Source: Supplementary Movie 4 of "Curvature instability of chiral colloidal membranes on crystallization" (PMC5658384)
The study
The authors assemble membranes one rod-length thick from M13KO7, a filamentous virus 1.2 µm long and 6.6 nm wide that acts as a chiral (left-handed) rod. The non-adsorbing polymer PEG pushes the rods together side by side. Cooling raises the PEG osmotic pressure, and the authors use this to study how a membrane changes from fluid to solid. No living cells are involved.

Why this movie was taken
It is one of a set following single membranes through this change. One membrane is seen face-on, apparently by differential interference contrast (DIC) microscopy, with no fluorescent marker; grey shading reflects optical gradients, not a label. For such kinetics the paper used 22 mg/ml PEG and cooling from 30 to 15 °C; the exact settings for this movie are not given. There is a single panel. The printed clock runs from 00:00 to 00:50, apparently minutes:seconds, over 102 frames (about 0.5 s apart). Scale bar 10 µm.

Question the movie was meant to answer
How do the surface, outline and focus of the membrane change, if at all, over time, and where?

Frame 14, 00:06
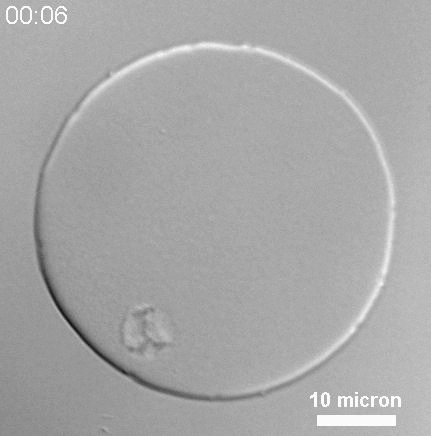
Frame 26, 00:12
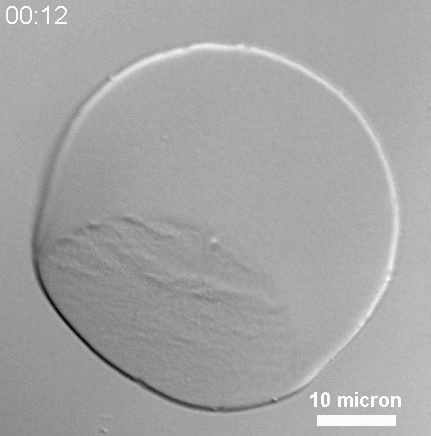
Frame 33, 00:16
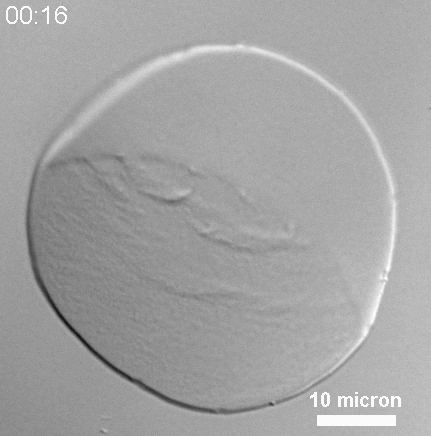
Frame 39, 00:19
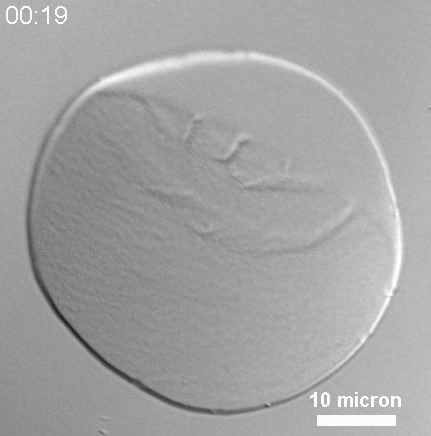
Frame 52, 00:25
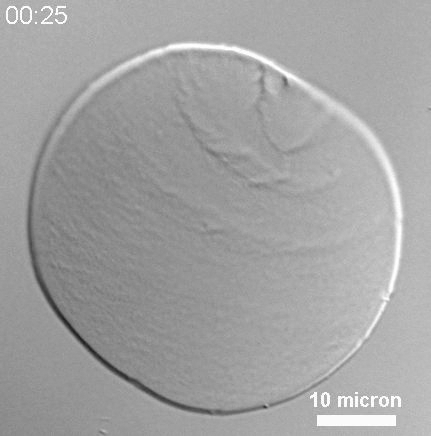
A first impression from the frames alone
The membrane widens across the growth direction and its projected area rises although freezing should densify it. The outline starts nearly round and ends flattened at both poles of the growth axis (beside the nucleus and where solidification ended) and bulged at the flanks. The earlier measurements give about 43-44 µm along and 47 µm across, with area up 5-6% at about 00:22 and still about 4% higher at the end. Closer packing at constant rod number and upright rods would shrink the area (established expectation). Inference: rods tilt or shift along their axes in the solid, so each takes more projected area; or freezing direction imprints an anisotropic strain; or the fluid lost area to out-of-plane bending. Each would be a shape change programmed by where the solid nucleates.

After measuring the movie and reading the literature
Virus membrane spreads wider as it freezes
In 2 of 2 chiral virus membranes that froze from a single starting point, the outline stretched and covered about 3-6% more area, although the paper's X-ray data say that the rods pack closer in the solid; the cause is untested.

A fluid sheet of parallel virus rods is a round disc. When it freezes the rods should pack closer: the paper's X-ray spacing falls from 11.74 to 10.03 nm. If the rods stayed upright the disc would shrink. In Movie 4 it does the opposite. Why is untested, because no movie here measures rod tilt.

In the fluid the traced area is steady to 0.1%. It stays flat while the nucleus sits inside, climbs with the front to +6-8% at frame 45 and settles at +4-6%, depending on edge criterion. The disc widens about 5% across the growth direction and shortens about 2% along it. Parts of the edge move out by 2 µm, more than the rim width, and a refocus changes area by 0.2% or less. The observation stands.

Area rose in 2 of 2 chiral single-nucleus membranes and in 0 of 3 others measured. Movie 2 gains 3%, again with its long axis across the nucleus-to-last-frozen line. Its area falls 2% while a ridged island grows, then jumps about 5% in some 5 s as the ridges anneal. Its defocused, remelted fluid also reads up to +3.5%, so the jump is better evidence than the final value. Two multi-nucleus membranes show about 0 and -2%, the nearly achiral one about -2%.

I favour, narrowly, collective rod tilt: tilted rods pack closely yet take more room in the plane. The interior grey level, which birefringence would alter, changes most in the two membranes that expand and follows their area (r = 0.98, 0.91). But the same signal grows without area gain in the other three (r = 0.29, -0.76, -0.92), and in the expanding two it is dominated by a gradient across the disc, so tilt would not be uniform and curvature may contribute. Aspect also rises slightly in the three non-gaining membranes, without the axis turning. A tilt near 20 degrees would give the elongation; offsetting the full X-ray densification, measured between two PEG concentrations, would need about 45 degrees.

The near-equal rival is stress-driven spreading during annealing, with buckling shaping the poles. Buckling can only reduce projected area. Edge uptake fits poorly with shifts inward in one place and outward in another; a domed start would need about 5 µm of height.

The source paper, the nearest work I opened, reports densification, buckling, annealing and noncircular solids; I found no area or elongation measurement in the parts read (Figs 2-4; supplement). Nine searches found none. Polarised light on many single-nucleus membranes would decide.

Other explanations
1. Plastic spreading or internal stress during annealing plus macroscopic buckling, no collective tilt: 34%. For: saddle buckling in Fig. 3c; the flattened upper-right edge is blurred and hence bent; Movie 2's jump comes with annealing; other solids also elongate slightly. Against: bending lowers projected area, so buckling alone cannot give a gain; spreading at closer packing needs extra area from somewhere.
2. New area from the edge or suspension (tilted fluid edge band widening, rods joining): 10%. For: the paper reports a fluid edge with rods attaching and detaching. Against: needs about 0.5 µm all round, whereas shifts run from -2 to +2 µm and the rim is not broader where it moved out; takes about 14 s. Rod supply was not measured.
3. Optical artefact (rim blur, defocus): 10%. For: criteria differ by 2%; Movie 2's remelted, defocused fluid reads up to +3.5%, as large as its gain, so Movie 2 alone is weak. Against: three criteria, refocus control, 2 µm in-focus shifts, and Movie 2's abrupt 5 s jump.
4. Looser lattice or voids in the solid: 5%. No gaps visible; SAXS argues against.
5. Domed or tilted fluid that flattened: 3%. Needs about 5 µm height; the early nucleus and rim are in focus together.

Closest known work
Nearest, opened: PMC5658384, the source paper. Same membranes and movies; it reports densification, buckling, annealing on edge contact and chirality dependence. Left as new: projected area rises in 2 of 2 single-nucleus chiral membranes, with the long axis across the nucleus-to-last-frozen axis.
Not opened (abstract openings in search results only): PMC11043355, flower-shaped 2D crystals in fluid vesicle membranes: strain shapes a solid growing in a fluid sheet, but in lipid vesicles. PMC4995677, virus rods with thermo-sensitive depletant: nematic droplets, not membranes. PMC6804139, smectic-C-like Langmuir monolayer: precedent for tilted 2D phases, molecular.
Nine searches found nothing reporting the effect; the collection is limited to open papers and much of the colloidal-membrane literature did not appear.

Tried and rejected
- Solid fraction from local texture variance: failed (at most 0.07 even when fully solid), not used.
- Particle-image tracking before fixed-pattern correction: fluid windows locked to zero, probably on the camera pattern; repeated with subtraction. Fluid strain could not be measured.
- Seed tracking in Movie 5: a tracked seed was lost, discarded. In Movie 7 seed distances change by about 2% or less by the end, consistent with no area gain.
- Area during Movie 2's melting (1.03-1.07, then 1.00-1.035 in the fluid) is confounded by temperature and defocus; no evidence for reversal, and it weakens Movie 2's +3% taken alone.
- Median grey-level shift cancels between domains of opposite sign; rms used.
- Grey-level change as a general predictor of area gain: rejected, since it fails in 3 of 5 membranes.

